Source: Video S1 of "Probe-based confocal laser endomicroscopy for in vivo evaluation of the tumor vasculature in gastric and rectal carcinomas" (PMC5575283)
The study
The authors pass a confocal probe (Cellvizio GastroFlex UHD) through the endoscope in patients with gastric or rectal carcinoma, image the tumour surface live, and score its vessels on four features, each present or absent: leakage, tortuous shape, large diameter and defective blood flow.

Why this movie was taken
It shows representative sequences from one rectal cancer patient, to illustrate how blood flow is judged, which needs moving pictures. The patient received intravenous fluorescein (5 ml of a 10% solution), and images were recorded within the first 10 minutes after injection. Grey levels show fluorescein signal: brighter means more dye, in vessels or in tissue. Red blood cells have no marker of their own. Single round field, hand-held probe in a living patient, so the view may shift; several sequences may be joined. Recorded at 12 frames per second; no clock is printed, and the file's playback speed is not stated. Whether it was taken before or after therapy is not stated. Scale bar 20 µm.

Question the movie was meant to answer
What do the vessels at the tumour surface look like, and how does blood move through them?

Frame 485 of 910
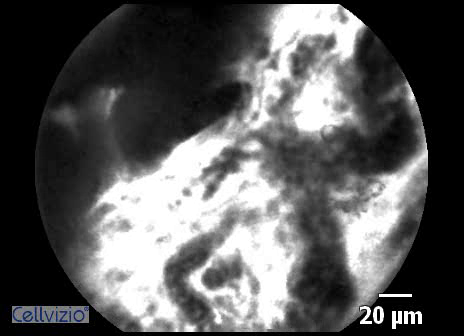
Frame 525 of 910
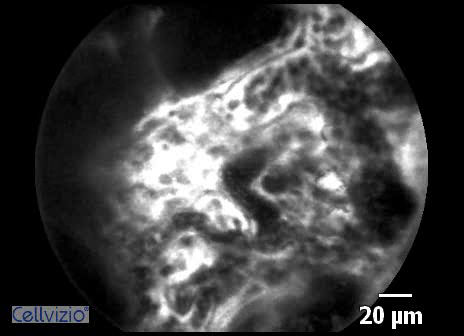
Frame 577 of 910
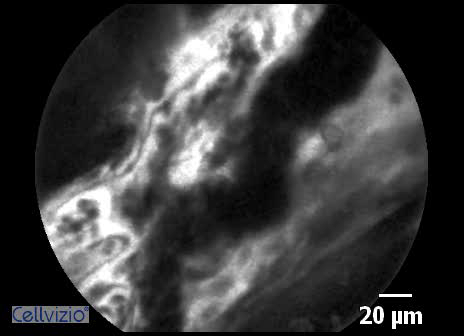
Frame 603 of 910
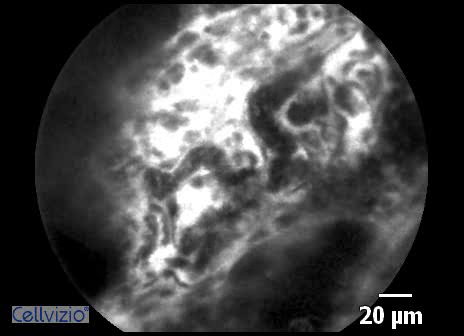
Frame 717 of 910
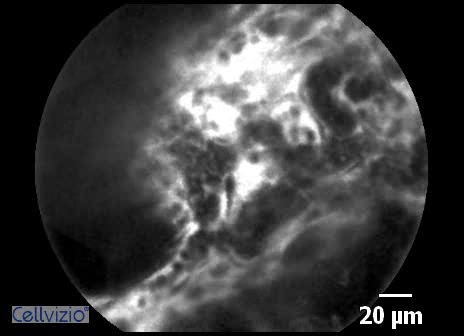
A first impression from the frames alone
Fan at the end of a thin strand looks larger and brighter later: possible fluorescein plume through the tumour epithelium. Seen: at frames 485-525 the strand ends in a faint, small flare roughly 15 µm across. At frames 753-805 the same-looking strand ends in a bright, grainy fan roughly 35-40 µm across, although the stroma as a whole is dimmer than at 485. It is narrow at the stromal side and widens away from it. Within 727-785 it did not visibly spread. Established: in confocal endomicroscopy of inflamed bowel, fluorescein can pass through focal epithelial gaps and form plumes on the luminal side. Inference: this may be a focal barrier leak across tumour epithelium, separate from vessel leakage. A stromal septum or dye-filled cleft entering focus would look similar, so growth is not established.

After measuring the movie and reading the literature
Dye fan looks bigger, but growth never seen
A fan of dye at the tip of a thin strand between two dark tumour lobes looks larger and brighter later in the movie, but it did not grow in any of the three stretches where it could be watched, so a shifted view of a fixed structure is more likely than a spreading leak, although the shift in depth could not be measured.

Two limits come first. Depth was not recorded, and my two stand-ins for it did not show a change of plane: the stromal edge is equally sharp throughout, and stromal texture does not break at the moment the strand brightens. The fan was also out of view from 575 to 735.

What is seen is simple. A thin bright line leaves the stroma between two dark lobes and widens at its far end. This one structure, in one patient, appears in three windows. Its head is about 13 µm wide at frame 485, about 17 µm and streaked at 553-563, and 27-33 µm, grainy and scalloped at 739-803, while the stroma dims. The first reader's observation therefore holds, with an intermediate form added.

A spreading plume should grow while it is watched. In none of three windows does the fan grow significantly; in the first and last it fades. The middle window is too short to count for much. The increase lies between windows. The strand bridges part of the gap: it is as faint at 731-735 as at 653-657, at nearly the same place in the field, then almost triples in contrast within eight raw frames as the view slides. A jagged grey line beyond the left lobe comes into clear view at the same time. Slow filling does not predict such a step. A change of depth or tilt does, and I give it about 70%.

One result cuts against a simpler version of this argument. I had taken the later fall in strand contrast as a return to the early state. Compared at matched positions, the late strand is brighter in 40 of 40 pairs, so the fall is largely an edge-of-field effect. A lasting shift of plane would give this, but so would real, rapid filling, to which I give about 15%.

What the structure is remains untested. The paper's Figure 2 shows by eye the same field, with the fan cut off and unmentioned; the paired biopsy shows thick tumour epithelium with infolded lumens and stroma between lobes. A dye-filled cleft or septum is the plainest reading. A static leak to the lumen, or dye-stained cells, is not excluded. Plumes through epithelial defects are known in enteropathy, and luminal leakage in bowel inflammation; the passages read in the source paper treat leakage only as vessel leakage.

Verdict: the size difference is confirmed; a growing plume is not supported; the change is best treated as a sampling effect, not proven as one.

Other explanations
(1) Real, rapid filling of the fan around 735-743 or while unseen: about 15% as cause of enlargement. For: persistent brightness afterwards (40/40), little stroma change. Against: no significant growth in 3/3 windows; step coincides with view movement; the head is already wide when first seen again. (2) Static escape of fluorescein to the luminal side through a focal epithelial defect: about 30% as identity. For: narrow at stroma, wide far end about 65 µm out, near a jagged line that could be the luminal surface. Against: lumen not identified, no epithelial gap resolved. (3) Dye-permeated cell or shed cells: about 15% as identity. For: thin stem, scalloped head. Against: 27-39 µm head is wide for one cell; no nuclei seen. (4) Display range, scatter or field position alone: about 15% as main cause. For: lobes brighten by about 25 levels; contrast falls toward the left field edge. Against: peak rises about 100 levels, outline changes, and brightness differs at matched positions. (5) Noise: excluded for presence, since the fan is tracked over many consecutive frames.

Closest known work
Nearest opened: PMC8966729, small bowel of Zambian children: intravenous fluorescein seen as plumes escaping through epithelial defects into the lumen, and between cells. Same: dye, technique, narrow-to-wide look. Different: enteropathy, lumen identified. What is left as new here is only an unproven, single example at a rectal tumour. Also opened: PMC10093200, review of gaps, shedding and luminal leakage in inflammatory bowel disease; PMC12943492, review: dark disorganised neoplastic epithelium with leaking vessels, and luminal leakage in bowel inflammation. Abstracts only, not opened: PMC13756262 and PMC8211682, barrier leakage in cirrhosis and food allergy; PMC8508681, barrier change in rat colon cancer.

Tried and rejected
My first reading that strand brightness simply reverses with probe movement was dropped: matched-position comparison went against it in 40 of 40 pairs. Tracking failed at 527-537 and 549; those frames were judged by eye. Edge gradient and stroma texture failed as depth controls. Motion blur is only weakly related to late strand contrast (rank correlation -0.35, p=0.05). Lobe brightening as dye entering epithelium was not claimed, because dark-pixel levels wander with view. The searches gave no matching fan in colorectal cancer; that is weak evidence of absence.

